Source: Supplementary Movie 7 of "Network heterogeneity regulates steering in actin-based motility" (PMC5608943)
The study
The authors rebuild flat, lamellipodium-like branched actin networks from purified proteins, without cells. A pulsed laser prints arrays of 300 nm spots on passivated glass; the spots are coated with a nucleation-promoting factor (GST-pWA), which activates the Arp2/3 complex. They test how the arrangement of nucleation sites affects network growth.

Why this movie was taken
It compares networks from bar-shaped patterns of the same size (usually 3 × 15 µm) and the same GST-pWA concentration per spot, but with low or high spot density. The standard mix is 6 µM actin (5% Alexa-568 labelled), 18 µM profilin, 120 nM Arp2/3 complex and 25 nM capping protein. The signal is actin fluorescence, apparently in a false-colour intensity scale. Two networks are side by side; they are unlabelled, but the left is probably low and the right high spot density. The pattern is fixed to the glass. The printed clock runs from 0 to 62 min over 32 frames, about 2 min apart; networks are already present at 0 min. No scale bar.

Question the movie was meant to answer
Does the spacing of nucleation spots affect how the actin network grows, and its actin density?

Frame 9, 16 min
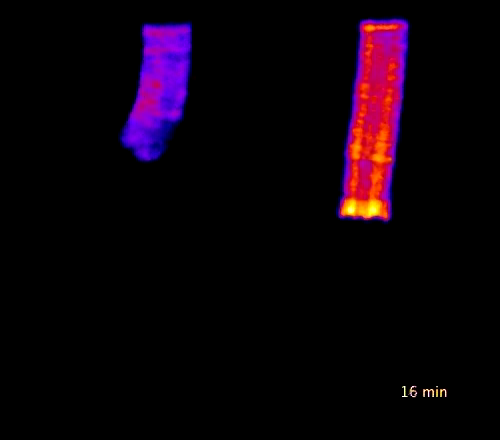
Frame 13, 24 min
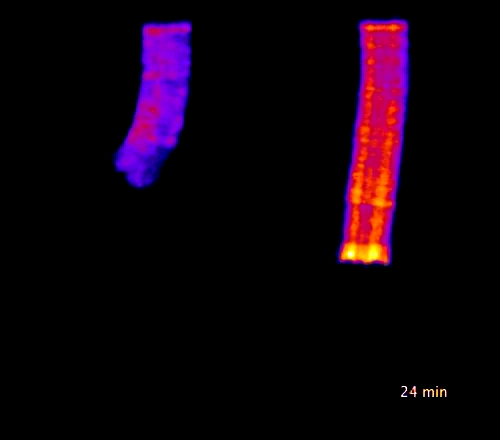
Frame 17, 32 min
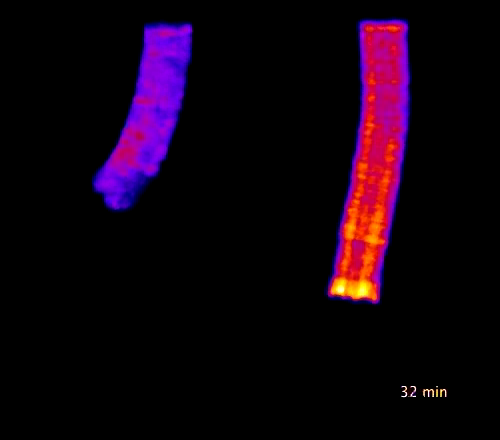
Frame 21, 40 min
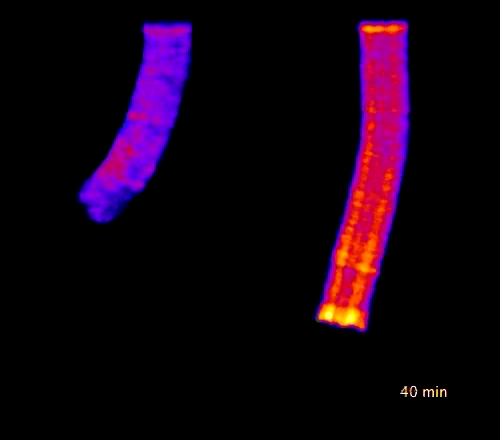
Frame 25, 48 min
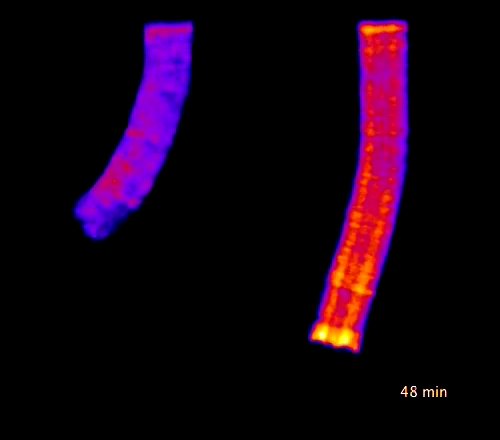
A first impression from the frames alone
The outer dense band fades in network made when the sheet pivoted, so the density change may record a mechanical event. Seen: between 10 and 12 min the dense sheet swings abruptly toward its sparse neighbour. Later frames (about 32, 42 and 62 min) show the outer band breaking off, while the inner band continues much closer to the bar. Tracing that break back, by subtracting its distance from the bar from the sheet length, puts its birth at about 8-12 min each time. It moves with the material, so it is a fixed mark. Inference: a pivot toward the inner side must open or stretch the bond to the bar on the outer side. That could remove primer filaments there and leave branching weak for tens of minutes, a mechanical memory in autocatalytic branching. The reverse order is also possible: outer branching weakened first and let the sheet tilt. The neighbour's depletion of monomer should weaken the facing side, which is not the side that fades.

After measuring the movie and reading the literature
A tilting actin sheet thins on one side
In one actin sheet, the side pulled away from its fixed base during a sudden swing made sparser actin for about ten minutes and kept a lasting mark; the momentary dimming at the base recurred in most of the largest swings of three other sheets, but the lasting mark did not.

A flat branched actin sheet grows from a bar fixed to glass, so material travels outward like a tape record. I recovered intensity from the false colours and straightened the dense sheet.

The first reader's observation holds, for one event in one sheet. The outer band drops at one material position in 22 of 22 late frames, in material born at 10.0-10.9 min. The sheet's largest rotation, 6-7 degrees, falls between 10 and 12 min. Outer density falls 19%, centre 12%, inner not at all. The bar also changes: its ends were equal until 10 min, the outer end fell from 143 to 105 at 12 min while the inner rose from 145 to 160, and equality returned by 22 min. So the weakness lasted about ten minutes, not tens, and nothing shows that branching weakened first, within two-minute sampling.

The general claim of a mechanical memory fails its most direct test. Following material after other large swings, the mark had the expected sign in 3 of 6 steps of at least 6 degrees and 4 of 10 of at least 4.5 degrees. The test is coarse, since the dense-sheet event itself reached only about 1.8 SD there, but it gives no support.

A narrower claim survives. At the bar, 7 of 8 steps of at least 6 degrees, in the sparse neighbour and two Movie 3 sheets, show the opened side dimming relative to the pressed side. For all 15 steps above 4.5 degrees the mean is +0.077 against a null of -0.006 +/- 0.025. But 4.5-6 degree steps give only 4 of 7 and later run the wrong way, smaller ones show little or nothing, and the threshold was chosen after looking. In the dense sheet, a later outer weakness has no matching pivot.

The immediate change could be simple stretching: geometry predicts about the right size (inference). In the dense sheet stretching alone does not explain eight to ten further minutes of weakness while the sheet turned slightly back. The source paper's rule, that a sheet steers toward its denser side, fits the direction but predicts continued turning, which did not follow.

Load adaptation is the nearest known principle: branched networks are denser under compression. Force, tethering, capping and nucleator were not measured here, so mechanism is untested. The pivot and mark are not mentioned in the source text, figures and supplement passages I read. Bieling 2016 could not be opened. Controlled tilts with labelled Arp2/3, imaged faster, would decide whether the ten minutes are memory.

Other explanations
(a) Stretching or dilution of material laid down during the swing. With 6.8 deg over about 25 px and about 13 px of growth I estimate a log ratio near -0.23 (inference), matching the observed step. It would be immediate and short, which is what the other sheets show. It does not by itself explain 8-10 min of weakness in the dense sheet while it turned slightly back (-0.6, -1.7, -0.5 deg). About 30% as main cause of the immediate change, with a separate cause of the persistence.
(b) Density fell first and steered the sheet, as in the paper's Case A (15%). Direction fits; but ratio was 0.99 at 10 min and turning stopped while the asymmetry persisted. A fall within the 2-min step is not excluded.
(c) Ordinary wandering of outer/inner density, coinciding with the pivot (10%). The later unexplained outer weakness (34-54 min) and the non-repeating mark favour this; the exact timing and rank-one size of both events disfavour it.
(d) Local nucleator loss (under 5%): full recovery by 22 min.
(e) Depletion by the neighbour (under 5%): wrong side, too sudden.
(f) Focus or vertical tilt (5%): could deepen the 12-min bar dip, but not a mark carried for 50 min.

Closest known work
PMC9328761 (Li et al. 2022 eLife, opened by keyword), the nearest: purified branched networks on patterned glass become denser and slower under compressive load through reduced capping. Same principle; differs in a uniform force applied by an AFM cantilever.
PMC5608943 (source, opened): imposed density differences steer sheets; here the order appears reversed.
PMC13015326 (opened by keyword): interface stress raises branched-actin density in cells; cites Bieling 2016 and Mueller 2017 as prior force-feedback evidence.
PMC5033619 (Bieling 2016): tried, not in the open collection, so any loading-history result there is unchecked.
PMC9033267: search abstract only; leading-edge fluctuations relax through branched growth.
What is left as new: one spontaneous pivot dated to one material mark with about 10 min recovery, plus an immediate bar asymmetry at the largest swings of three other sheets.

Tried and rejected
Lasting mark as a general rule: not supported, 3 of 6 and 4 of 10. Continuous link between turning and density: rejected; only the largest swings show it. Drift: bar fixed within about 2 px. General fading: inner band unchanged across the step. Density first: no earlier asymmetry, no lead at lags -3 to -1, and level before turning does not predict its sign (r=0.04, n=38). Bend dating unstable, dropped (first attempt crashed). First sparse-sheet bar test used wrong windows, redone.

